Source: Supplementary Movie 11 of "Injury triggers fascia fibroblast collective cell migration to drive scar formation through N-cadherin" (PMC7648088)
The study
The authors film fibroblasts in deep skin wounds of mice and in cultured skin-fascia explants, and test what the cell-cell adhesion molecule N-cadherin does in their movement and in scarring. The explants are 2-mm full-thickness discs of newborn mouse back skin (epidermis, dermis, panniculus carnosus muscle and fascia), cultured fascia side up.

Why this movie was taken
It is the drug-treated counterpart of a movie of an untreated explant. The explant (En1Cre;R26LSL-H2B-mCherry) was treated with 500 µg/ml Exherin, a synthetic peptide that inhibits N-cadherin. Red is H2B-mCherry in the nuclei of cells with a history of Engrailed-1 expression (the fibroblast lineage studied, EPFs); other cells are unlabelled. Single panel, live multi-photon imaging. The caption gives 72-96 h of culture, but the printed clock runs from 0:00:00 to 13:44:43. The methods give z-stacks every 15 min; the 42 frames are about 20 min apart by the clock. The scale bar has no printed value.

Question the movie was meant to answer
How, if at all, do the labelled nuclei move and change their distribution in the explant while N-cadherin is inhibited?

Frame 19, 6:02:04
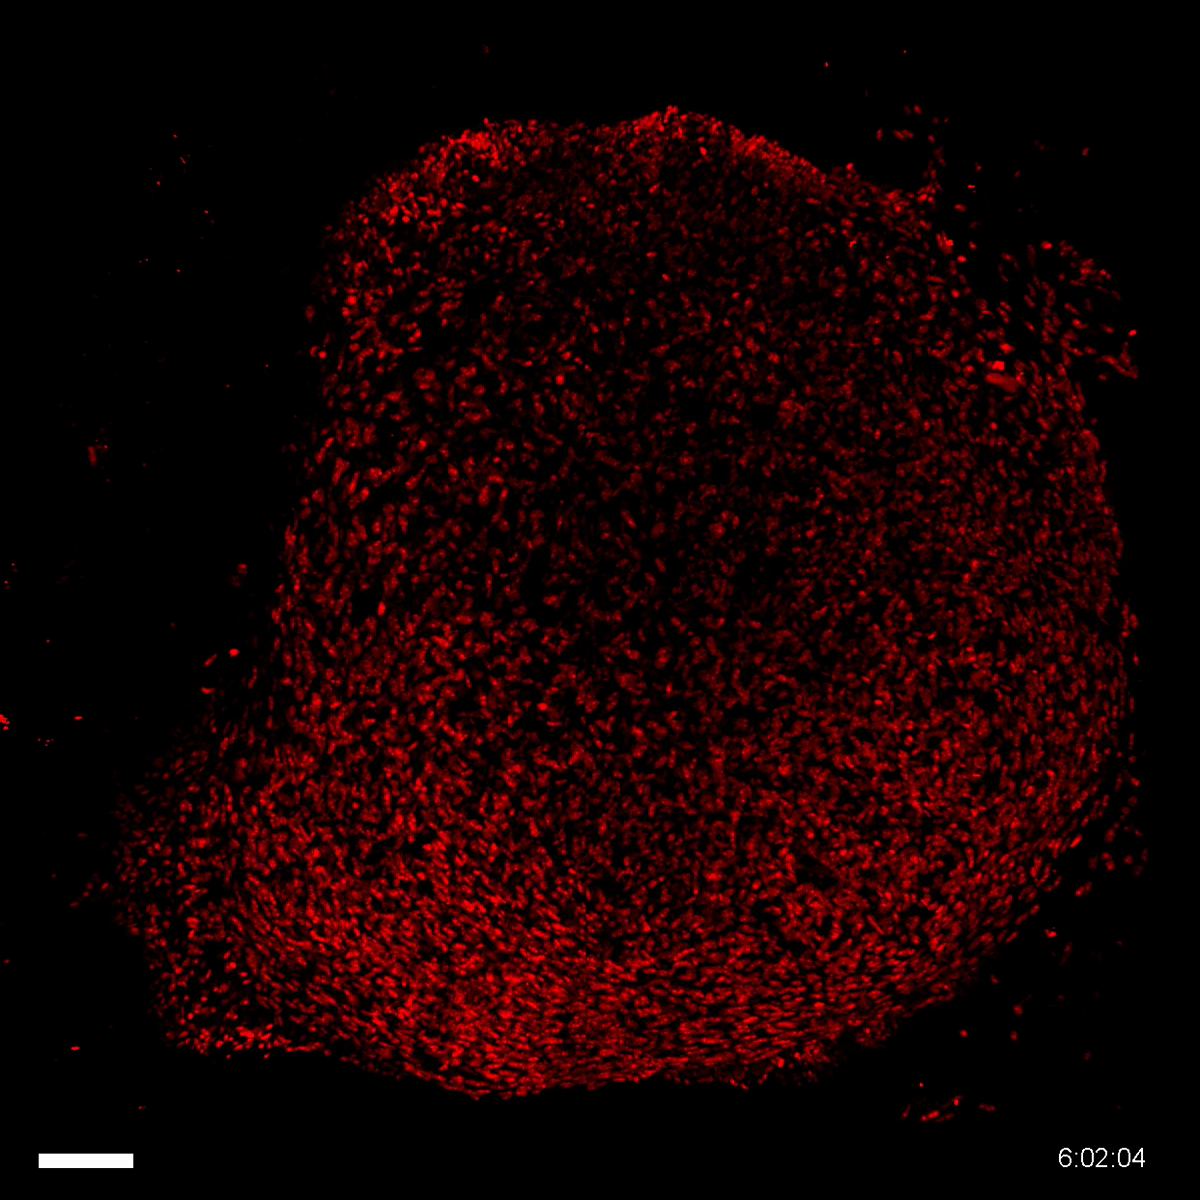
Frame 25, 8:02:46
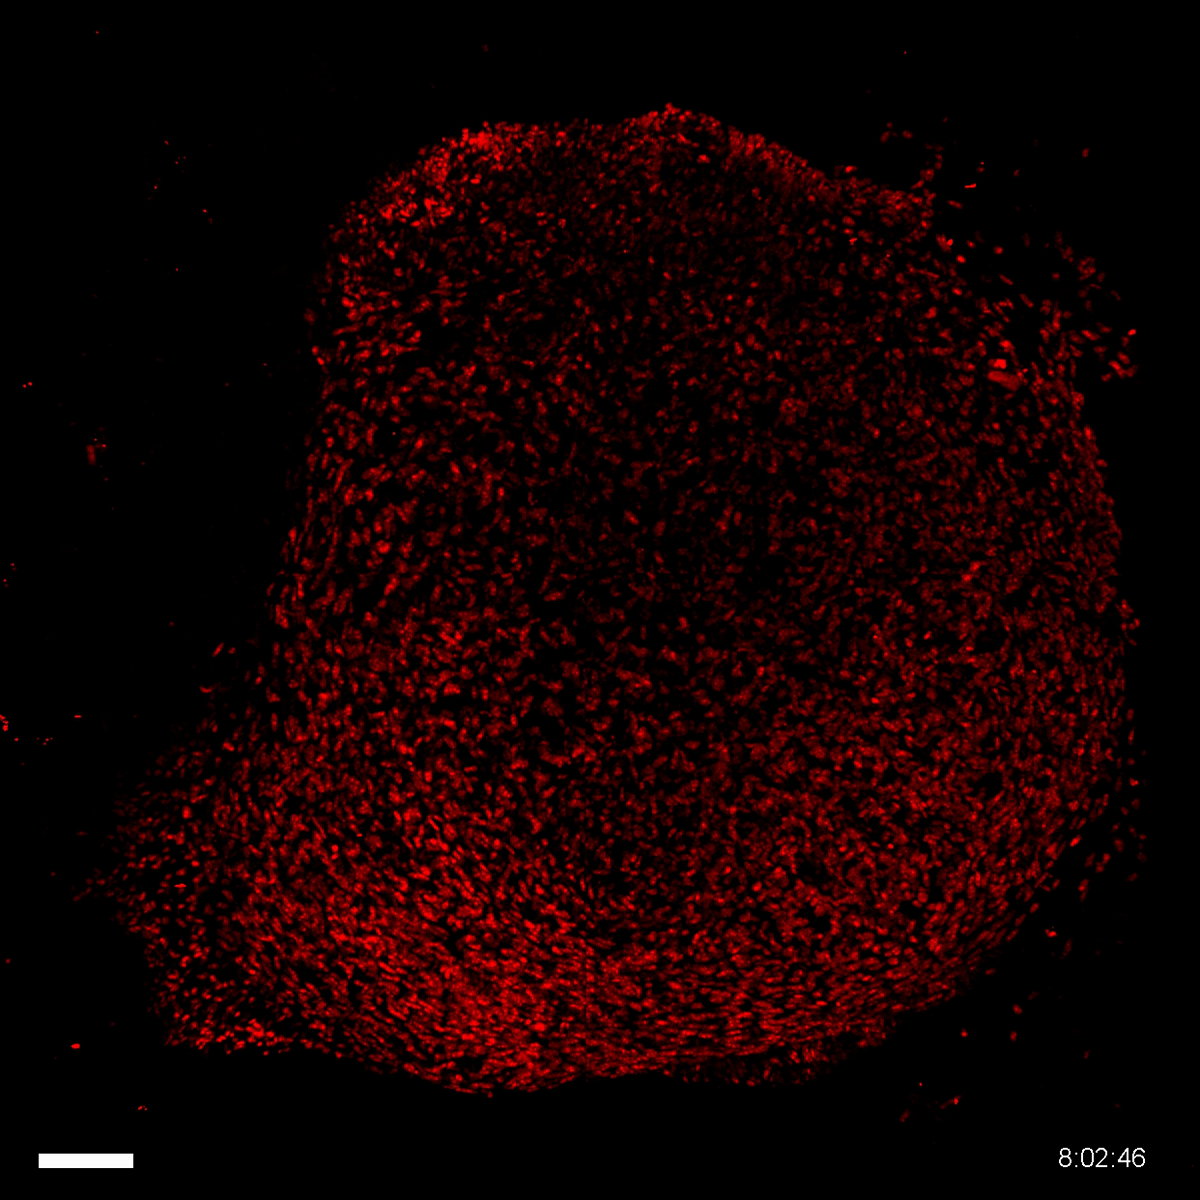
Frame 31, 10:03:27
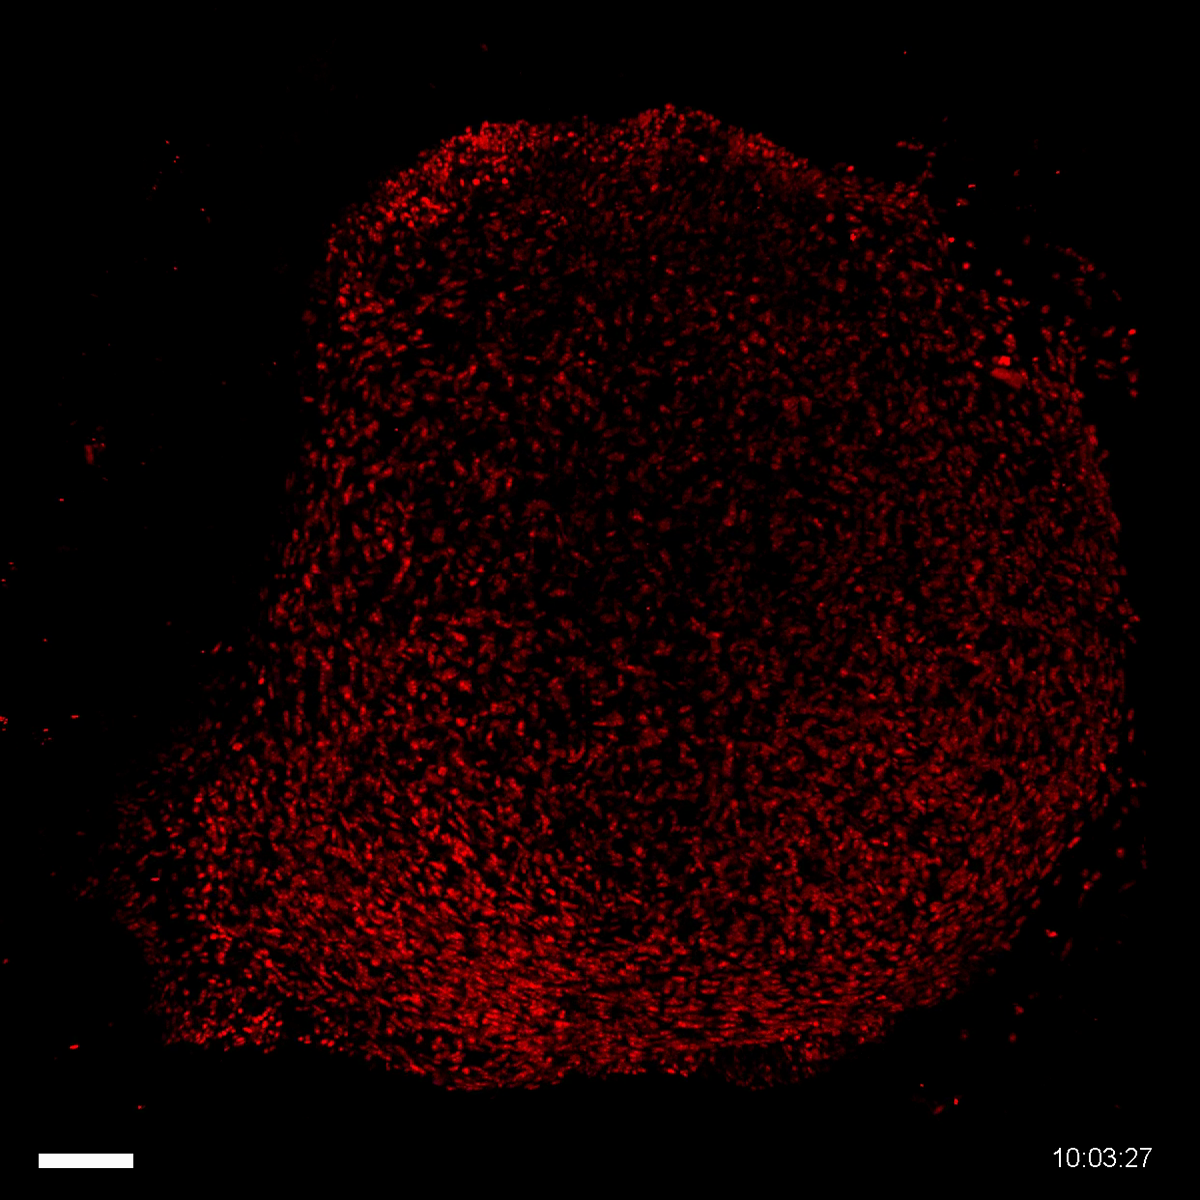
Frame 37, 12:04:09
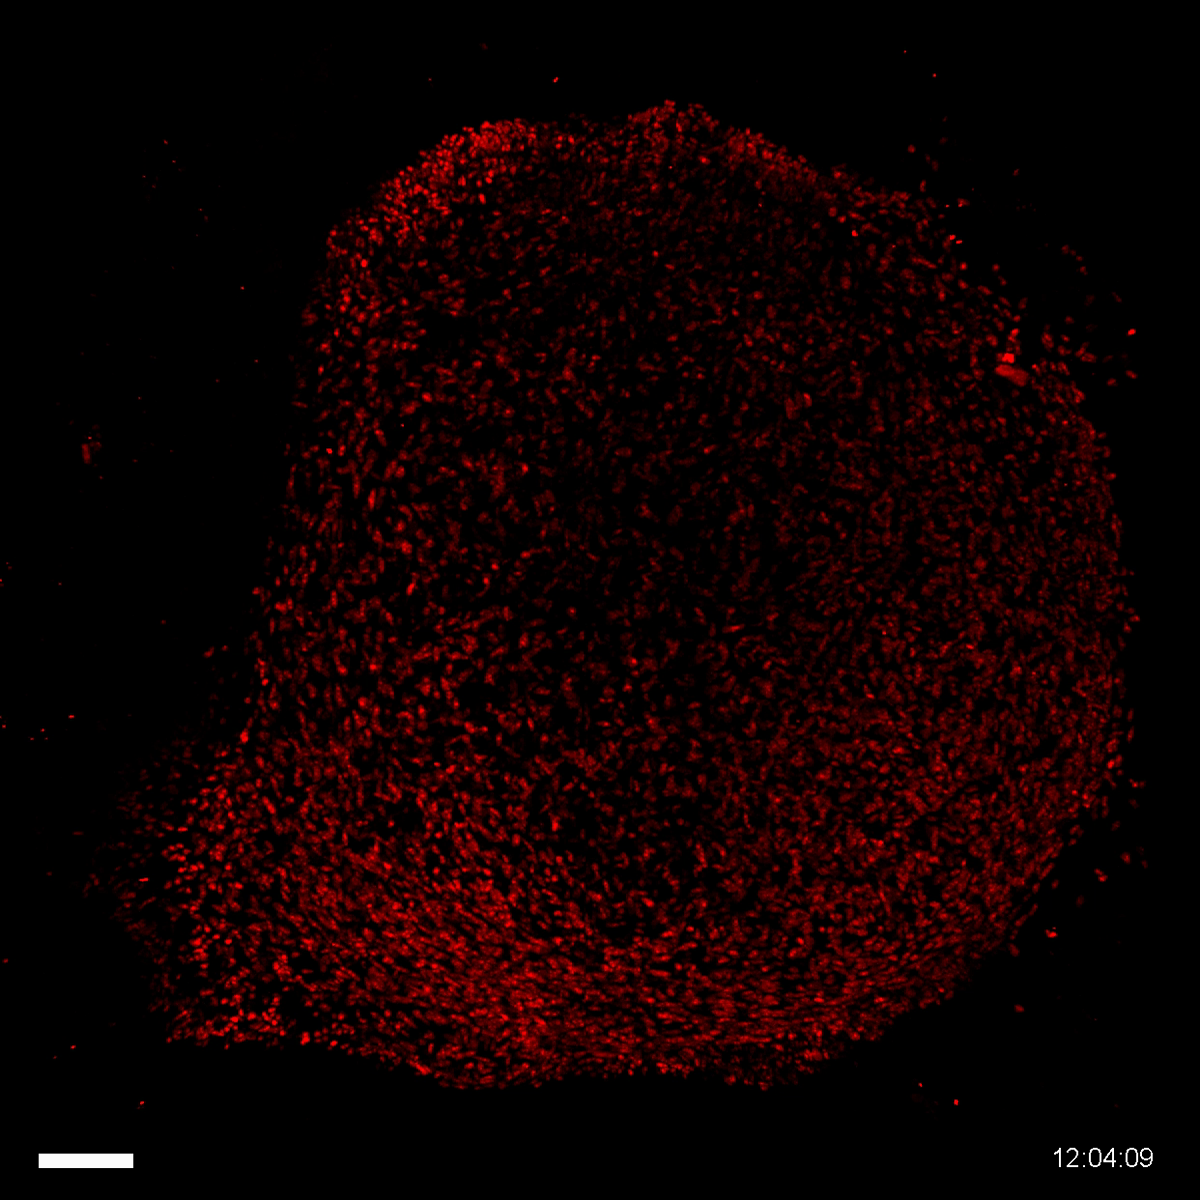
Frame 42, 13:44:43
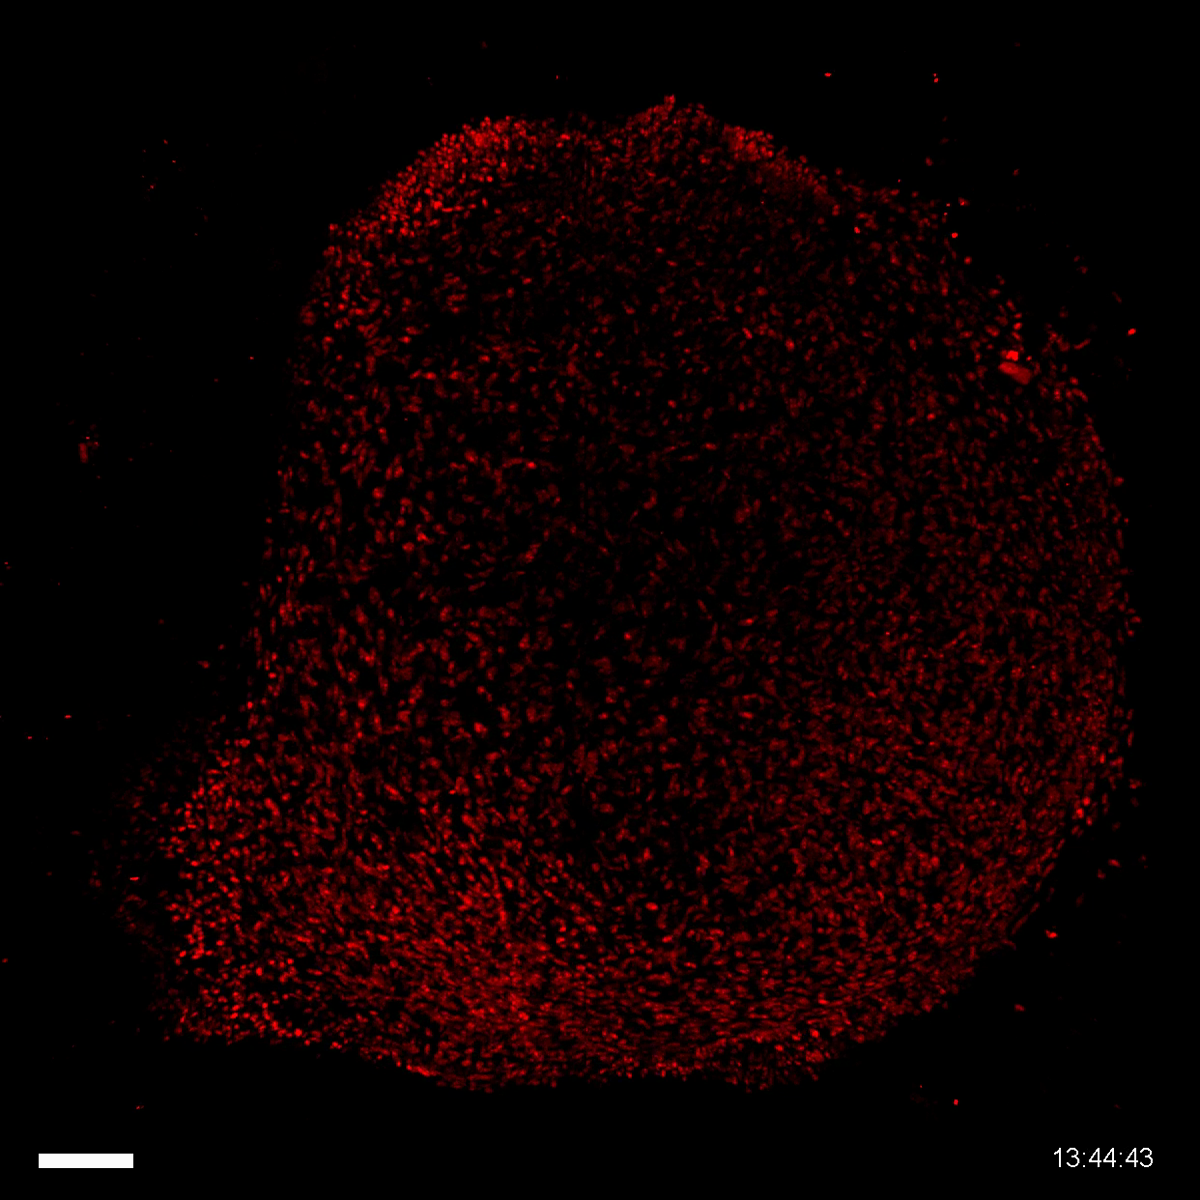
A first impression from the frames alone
Nuclei left behind by the withdrawing layer become small and round, and this state extends along the margin and flank. Seen: the thin row near the tip becomes a broader scatter of small, round nuclei as the gap opens. Later, similar bead-like nuclei line the margin toward the dense zone and the corner flank, while cells still in the moving layer stay elongated. No clear fragmentation is visible. Established: nuclear shape in fibroblasts follows cell spreading and tension, and detachment can lead to apoptosis. Inference: rounding marks loss of tension and may spread as neighbours unload; it could also be early death, end-on viewing, or another layer being uncovered.

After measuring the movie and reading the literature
Some edge nuclei of an explant round up
In one drug-treated mouse skin explant, the outermost nuclei become slightly rounder late in the movie along several parts of the edge, while the nuclei at the corner where cells move away were already rounder than their neighbours at the start.

Limits first: this is one treated explant, seen in projection, without membrane or death marker. Cause and drug dependence cannot be tested.

The reader saw small round nuclei left at the corner, then a round state creeping along margin and flank. Bead-like nuclei are indeed visible at frames 25-42. The question is whether nuclei changed, and whether the change travelled.

At the corner no change is measurable. With a roundness measure checked on synthetic ellipses, corner and tip nuclei are rounder than the dense zone from the start (0.22-0.23 against 0.12-0.15) and shift only within scatter. Twelve tracked tip nuclei and 36 corner nuclei do not change on average. Through the middle of the movie slower corner nuclei are rounder, and the moving population leaves up and right, as the authors' track plot shows (Fig. 4i). The simplest inference is sorting: elongated movers leave, rounder cells stay and, fading less than the rest, stand out.

Along the margin toward the dense zone the reader is right: the round fraction doubles, and 48 tracked nuclei become rounder on average (+0.092+/-0.029; 7 elongated-to-round, 1 reverse). The broad flank does not change. The margin is not alone: the outermost rows rise from 0.19 to 0.29, in 15 of 18 sectors. In tracks 123 of 206 rim nuclei become rounder, against 511 of 960 inside (p=0.017 for the shifts). The effect is small, and 83 of 206 go the other way or stay.

Spread from the corner is not supported: the tip does not change, and sector rise does not follow distance from it (p=0.59). Against my reading, tracks show the strongest change 30-90 degrees from the tip and a weak one beyond, so a short spread is not excluded. Dimming, compression and sharpness do not create the effect. The shrinkage is not specific.

The untreated nuclear movie shows no rim excess (248 of 456, p=0.95 against its interior), nor does the oral band. One explant each does not make a drug effect.

Edge relaxation is an ordinary candidate, since detached cells round their nuclei (PMC4177564). Curling of the rim or early death remain. The paper found unchanged caspase-3 and Ki67, and lower alpha-SMA at day 5 but not day 3; it does not report nuclear shape. A modest edge effect, low interest unless repeated with depth.

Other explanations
Rounding spreads from the corner, about 12%. Against: tip nuclei themselves do not change; sector rise does not follow distance from the tip (rho -0.14, p=0.59) and late levels are equal near and far (0.269 and 0.286); the largest sector rise is at lower right. For: in tracks the strongest change is 30-90 deg from the tip (+0.086+/-0.025, n=45) and it is weak beyond 90 deg. No ordered onset was tested at single-cell level, so a short spread along the S margin is not excluded.

Early death, about 20% as the rim cause. For: compact bright beads, and some loose nuclei that shrink or vanish (off-tissue count 98 to 67, confounded by bleaching). Against: no clear fragmentation; caspase-3 in scar area not different (p=0.4066, n=3/4), but that is not the rim and not live.

Rim curling or end-on viewing, about 30% for the rim: needs z-stacks, cannot be run. Fig. 2f shows strong depth curvature in a control explant.

Another layer uncovered, or track jumps in dense tissue: plausible at the corner, cannot be excluded at the margin.

Bleaching, compression or sharpness, about 5%: against, a check.

Exherin as cause: not decidable. One treated against one untreated explant, with different magnification and strong swarming in the control. No direct treated-versus-control test was done, and the two rim shifts (+0.042+/-0.012 and +0.016+/-0.009) are not clearly separable.

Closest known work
PMC4177564 (opened): spread stem cells detached with trypsin round their nuclei within minutes without measurable volume change; less stress-fibre load, rounder nuclei. Same: loss of spreading goes with nuclear rounding. Different: isolated cells, known cause. PMC7648088 (source, opened): same movie and drug; migration, caspase, alpha-SMA, not shape. Abstracts only: PMC9443471 (force shapes nuclei on fibres), PMC8995460 (ADH-1, cancer-cell apoptosis), PMC5001707 (cells at the surface of collagen microtissues). Left as new: only a small outer-row shift in one explant; no match in three searches, which see only titles and abstracts.

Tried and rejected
Threshold segmentation with aspect ratio was too noisy in crowded tissue. First runs of the curvature measure failed on run time or a missing file; replaced by a check. An absolute tissue threshold was replaced by a relative one because of bleaching. Dimming, compression, offset and sharpness rejected as causes. Size decrease rejected as non-specific. Slow-equals-round is absent at the right side and weak or reversed over the whole explant late. An earlier wording, that the rim changes evenly round the perimeter, was withdrawn after track counts by sector.

